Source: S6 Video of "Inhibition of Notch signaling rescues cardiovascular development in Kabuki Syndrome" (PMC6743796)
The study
Kabuki Syndrome is a human congenital disorder, often caused by mutations in the histone methyltransferase gene KMT2D. The authors made zebrafish kmt2d mutants by CRISPR/Cas9 and examine how the heart and blood vessels develop in them.

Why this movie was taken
It follows the blood vessels of one living, anaesthetised kmt2d zy59 mutant (19 bp deletion, early stop codon) overnight, from 3 to 4 days post fertilization. S5 Video is the wild-type counterpart. The kdrl:GFP transgene (green) marks endothelial cells, which line blood vessels, and endocardial cells, which line the heart. Confocal, single panel, lateral view of the head region where the aortic arches develop, head toward the viewer's left. Individual vessels are not labelled in the frames. Scale bar 100 µm. There are 60 frames and no printed clock; the methods give 20 min intervals over 12 h, but the figure stills for this experiment run to 15 h, so the exact interval is unsure.

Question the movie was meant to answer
How do endothelial cells and vessels in this region behave over this period in a fish lacking normal Kmt2d?

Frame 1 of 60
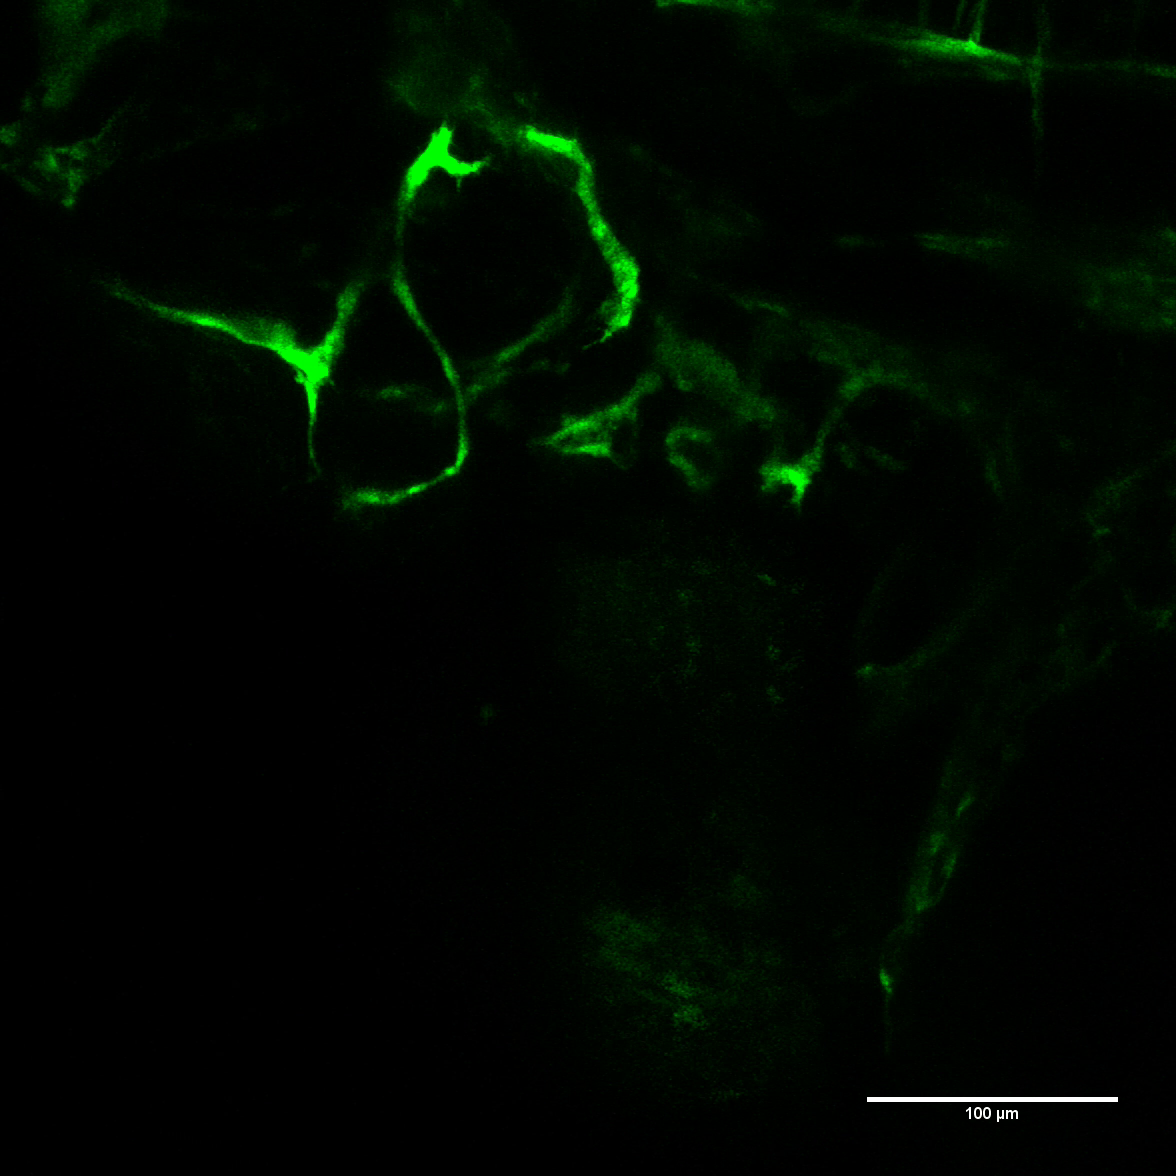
Endothelial cells in the mutant's head are building the vessels around the pharyngeal arches, and part of this network still looks unfinished. In normal larvae, the aortic arch arteries carry blood from the heart through the pharyngeal arches toward the gills and dorsal aorta, while smaller head vessels sprout and join around them. In other zebrafish vessels, VEGF drives tip cells to extend filopodia, Notch restrains their neighbours from doing the same, and sprouts that meet fuse and open a lumen. Kmt2d methylates histone H3 at lysine 4, largely at enhancers, so its loss could disturb the gene programmes that set this balance. The movie tests how endothelial behaviour unfolds without normal Kmt2d.

kdrl:GFP now shows slender vessels curving around dark, unlabelled tissue. Toward the head, a strongly labelled branch point sends a fine process ventrally. More dorsally, one vessel ends in a forked, spiky tip, and its posterior neighbour tapers into filopodia-like threads, so both are probably sprouting. Some apparent ends may simply leave the imaged depth. Farther back, short branches and a small ring-like profile are probably developing arch vessels. The faint, diffuse ventral signal may be endocardium in the heart. One frame cannot show whether these tips will advance, retract or fuse, or whether any feature is abnormal.

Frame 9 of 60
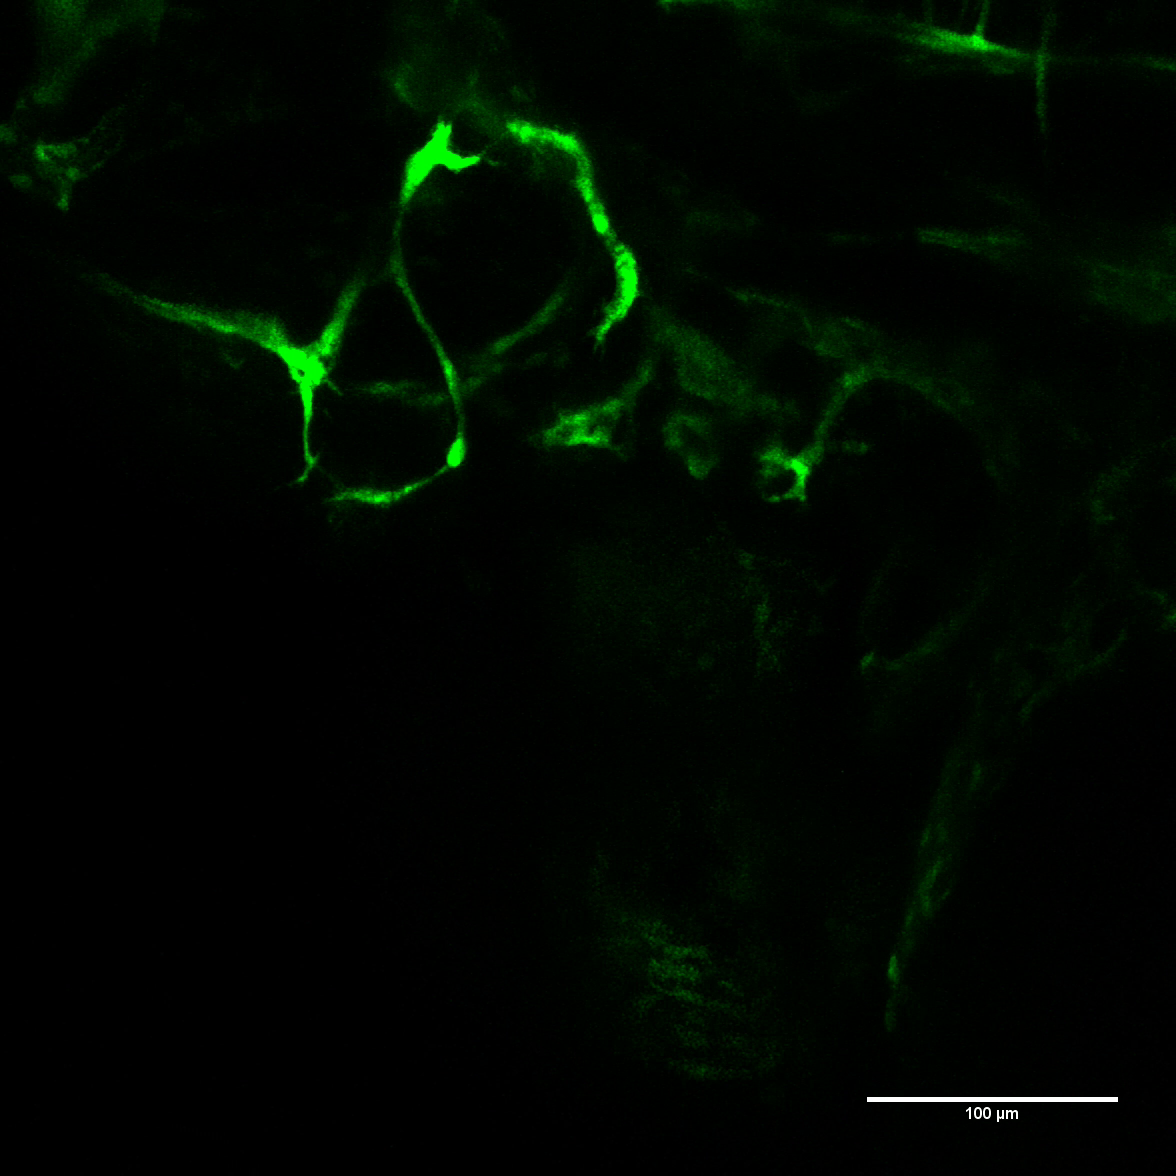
Endothelial cells are remodelling their tips and redistributing along existing vessels, and one pair of tips has touched, at least briefly, while the overall network holds its shape over roughly two hours (interval uncertain). The headward branch point's ventral process has thickened, and its end has gone from a tapering thread to a small fork. In the last few frames of this interval a faint straight thread, about 14 µm long, runs from that fork to the end of the looped vessel. Probably a filopodium has spanned the gap; it is a single thin process with no lumen, and nothing here reports a junction.

In the looped vessel, a slight swelling at the ventral bend has become a rounded bulge by now, while the segment beyond it has thinned. A cell body has probably gathered there, through migration or rounding before division; no division is visible. The posterior neighbour sent out a thread of about 15 µm and drew it back, ending more beaded, with little net advance. Farther back, a compact branch end has curled its processes round into a ring with a dark centre, perhaps an opening lumen or a loop of processes. The dorsal forked tip has barely moved, so tip activity differs across this mutant's network.

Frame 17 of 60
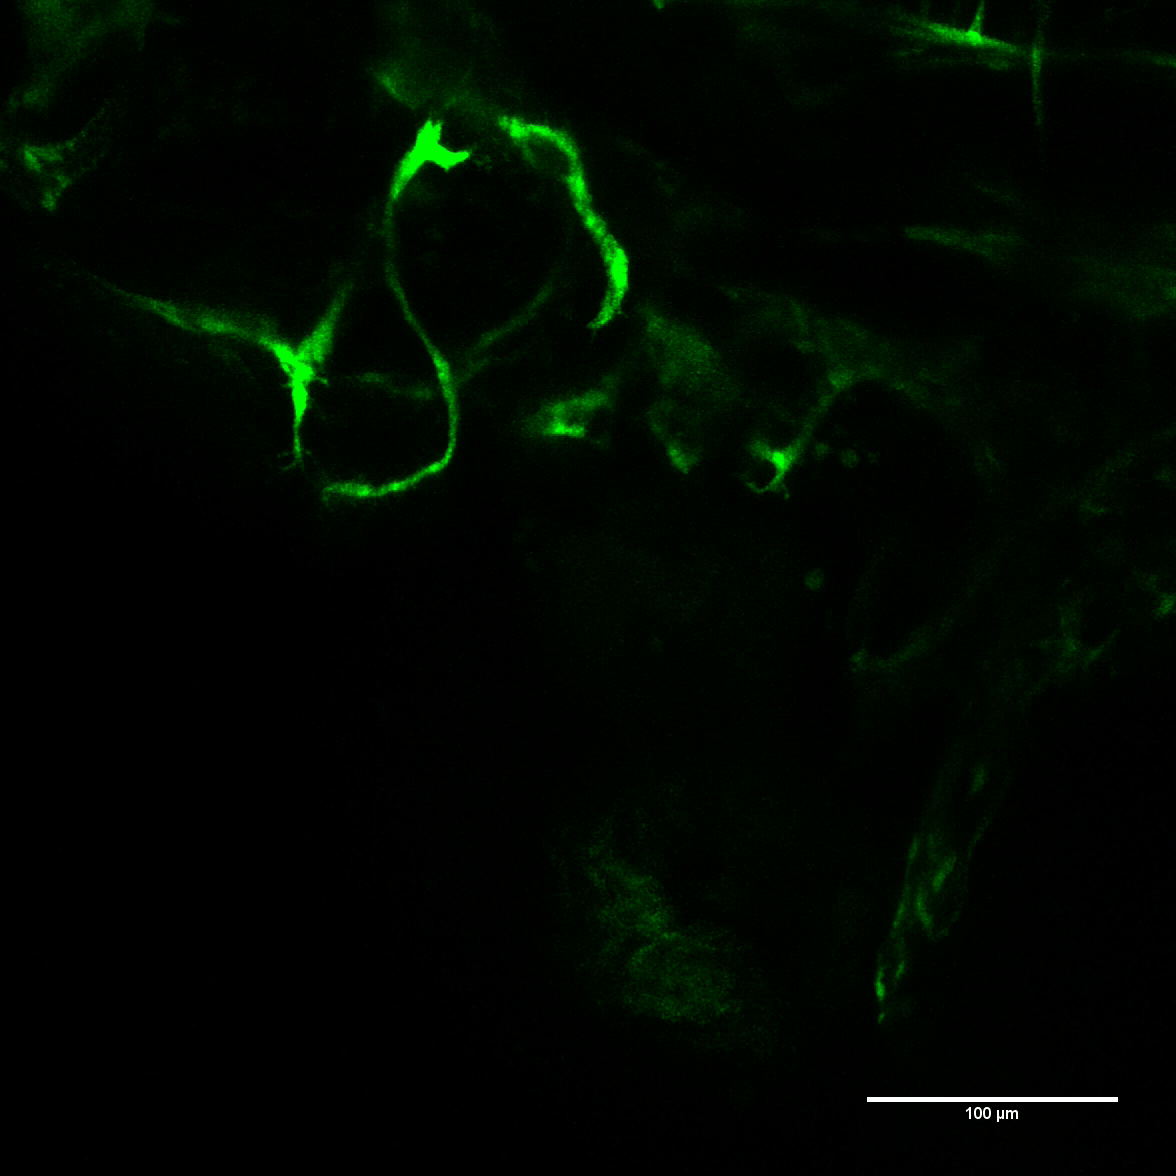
Endothelial cells are smoothing out along existing vessels, and the thin filopodial bridge at the ventral gap has not been stabilised. The thread between the headward process and the looped vessel's end faded during this interval and is no longer distinct, so that contact, if it was one, was lost. The process has thickened near its base and splits into several short prongs, so it is still probing.

In the looped vessel, the rounded bulge at the ventral bend shrank within one frame of its peak and was gone soon after, leaving a more even, thicker segment. A cell that rounded up and then spread again would explain this, as would a cell body moving through the bend; division remains possible, but no paired daughters are visible. The posterior neighbour has also lost its beading, and its end is now blunter. A dark gap between two strands near its dorsal end, present since the start, could be an early lumen. Between the dorsal fork and this neighbour, the fork's thread has shortened while faint fine processes begin to fill the gap.

Farther back, the compact branch end keeps its dark centre, roughly 10 µm across, but the rim is thick on one side and thread-like on the other. A tube bending out of the plane or a loop of processes would both look like this. The faint strand that ran from the headward branch's dorsal arm to the looped vessel has dimmed, probably because it has slipped below focus.

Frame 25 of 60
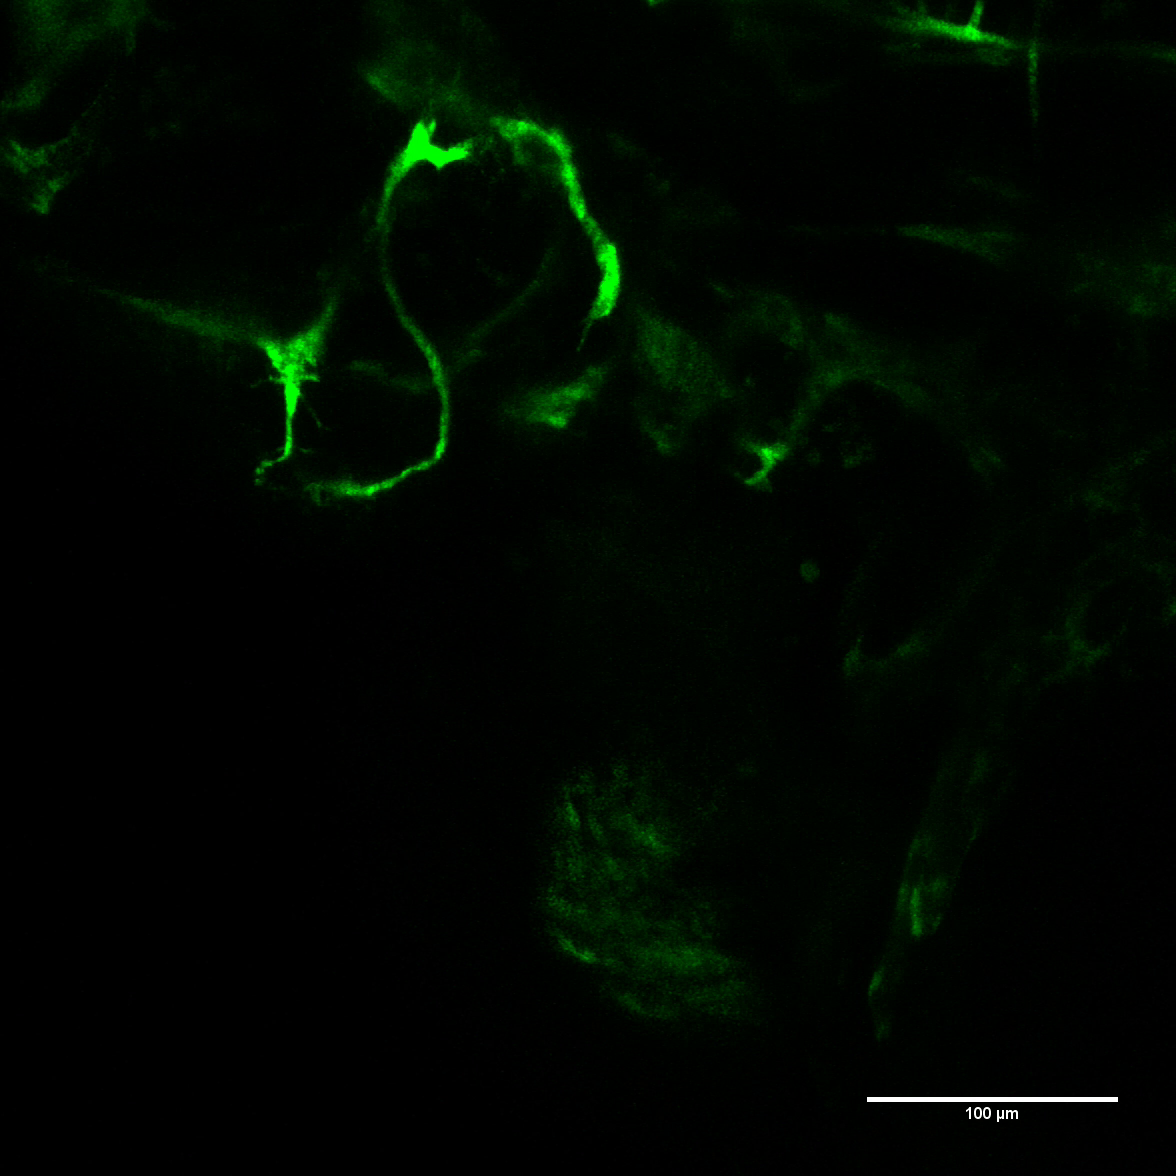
Endothelial tips in this mutant are still exploring, but they are not converting that activity into new connections. The headward branch's ventral process has grown a thin extension of roughly 10 µm that hooks toward the head, away from the looped vessel's end, while extra filopodia-like spikes have appeared near the branch point. This weakens the earlier idea of an imminent join, although one turn of a process does not rule it out. The looped vessel's free end has gained little.

In the posterior neighbour, kdrl:GFP first shifted from a taper into a compact, thicker terminal body with short threads, and a single fine filopodium now points ventrally from it. Probably the leading cell pulled in its edge, gathered its body at the tip and is probing again. The dorsal gap persists, consistent with either a lumen or two parallel strands. Deeper vessels look dimmer, perhaps from focus drift or bleaching, so regression cannot be inferred.

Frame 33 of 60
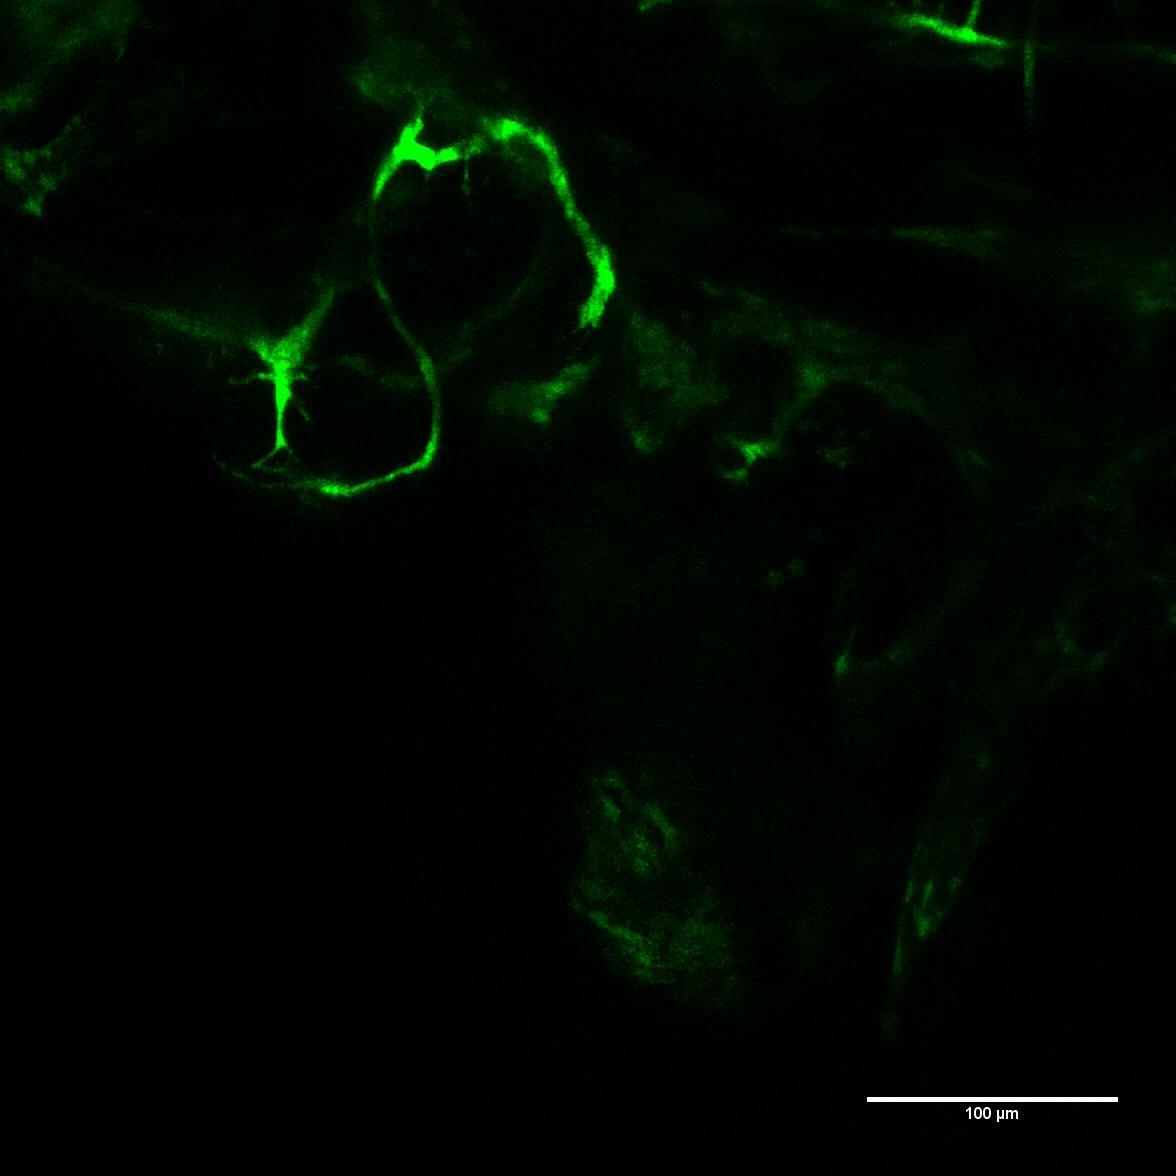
Endothelial tips are now reaching into the gaps between neighbouring vessels, and at the ventral gap two of them have probably touched again. The looped vessel's ventral end sent fine threads headward beneath the headward branch. The branch's hooked process then straightened into a two-pronged fork, and in the last few frames a thread joins the prongs below, closing a small triangle with an opening of roughly 7–10 µm. This is more extensive than the earlier single thread. Only faint, fuzzy signal links it to the looped vessel's thick end, and no lumen is visible.

Dorsally, kdrl:GFP processes now span much of the gap between the fork and the posterior neighbour, at about twice their earlier strength, and a thread hangs ventrally from them. These are probably filopodia testing a second contact.

The posterior neighbour's filopodium swung headward and lengthened to about 15–20 µm, then withdrew, leaving a blunt end with short threads and only a slight advance. It probably found no stable anchorage. Meanwhile, the looped vessel's upper segment thinned and dimmed below a still-strong dorsal portion. Endothelial cytoplasm may be shifting dorsally, or the segment may be leaving focus; a break cannot be concluded.

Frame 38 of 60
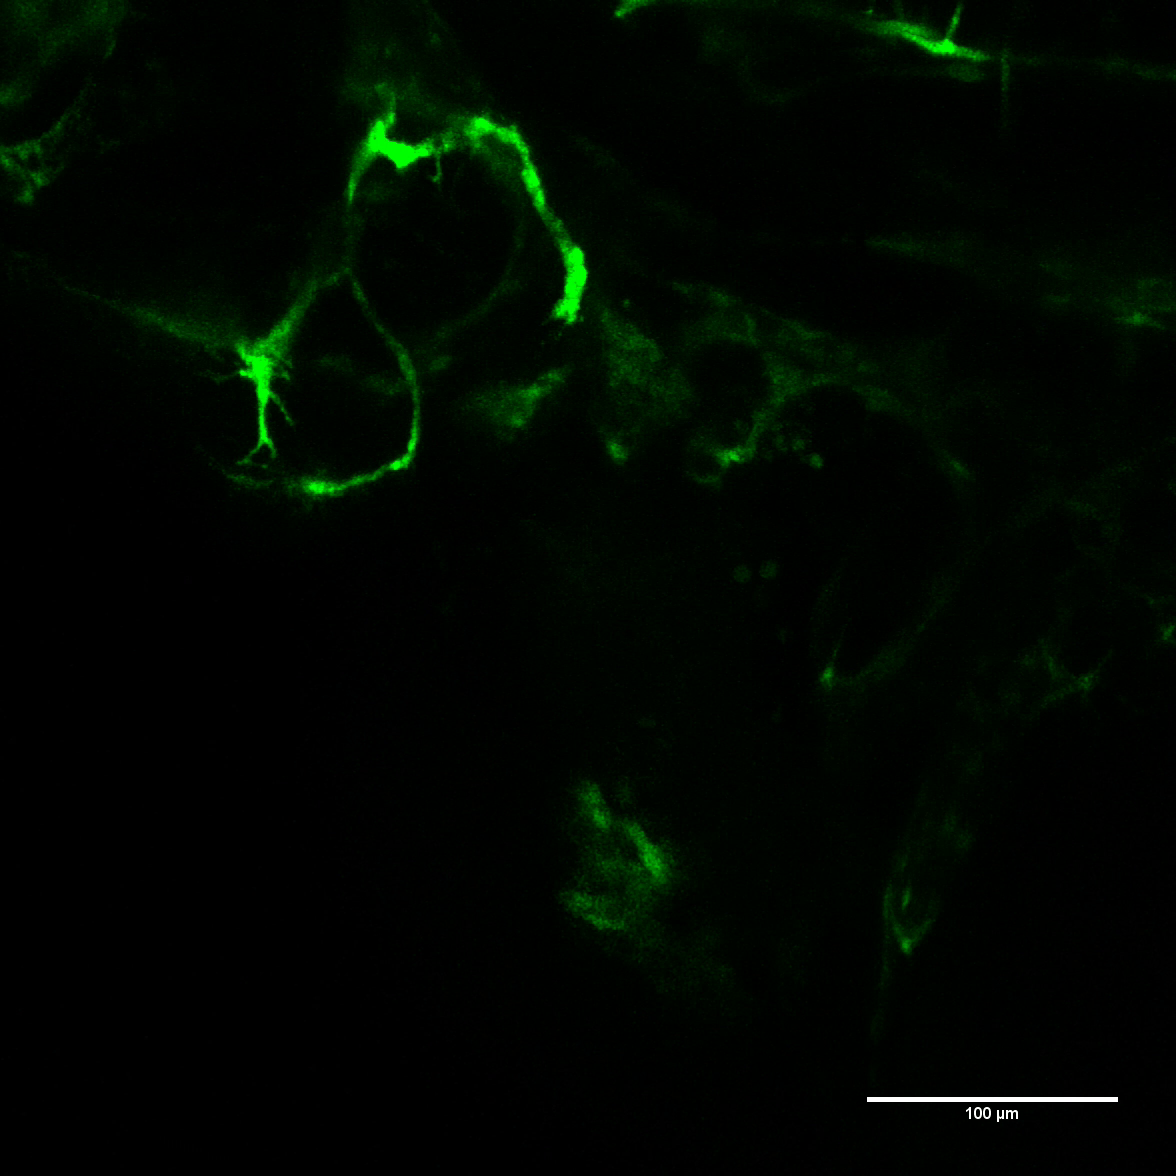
The endothelial network is keeping its contacts while the larva shifts by about 10 µm, which brings other strands into view. The headward branch's dorsal arm now meets the looped vessel's upper segment in a clear Y-shaped junction. A faint strand spanned this site at the start of the movie and then faded, so this is probably an existing connection or a crossing vessel returning to focus, not a new branch; no lumen shows. The looped vessel stays dim just above the junction.

At the ventral gap, the headward process still ends in a fork whose prongs are closed by a thin thread, and a second thread from the looped vessel runs headward beneath it. The signal there flickers from frame to frame, as expected for filopodia, and only weak, diffuse signal reaches the looped vessel's thick end. The spike on the posterior side of the process holds at about 16 µm. The posterior neighbour's short ventral threads came and went without advancing its thick end, suggesting unstable probing.

The ventral signal keeps changing shape while the vessels hold theirs, as expected if endocardium in a beating heart is sampled at different phases.

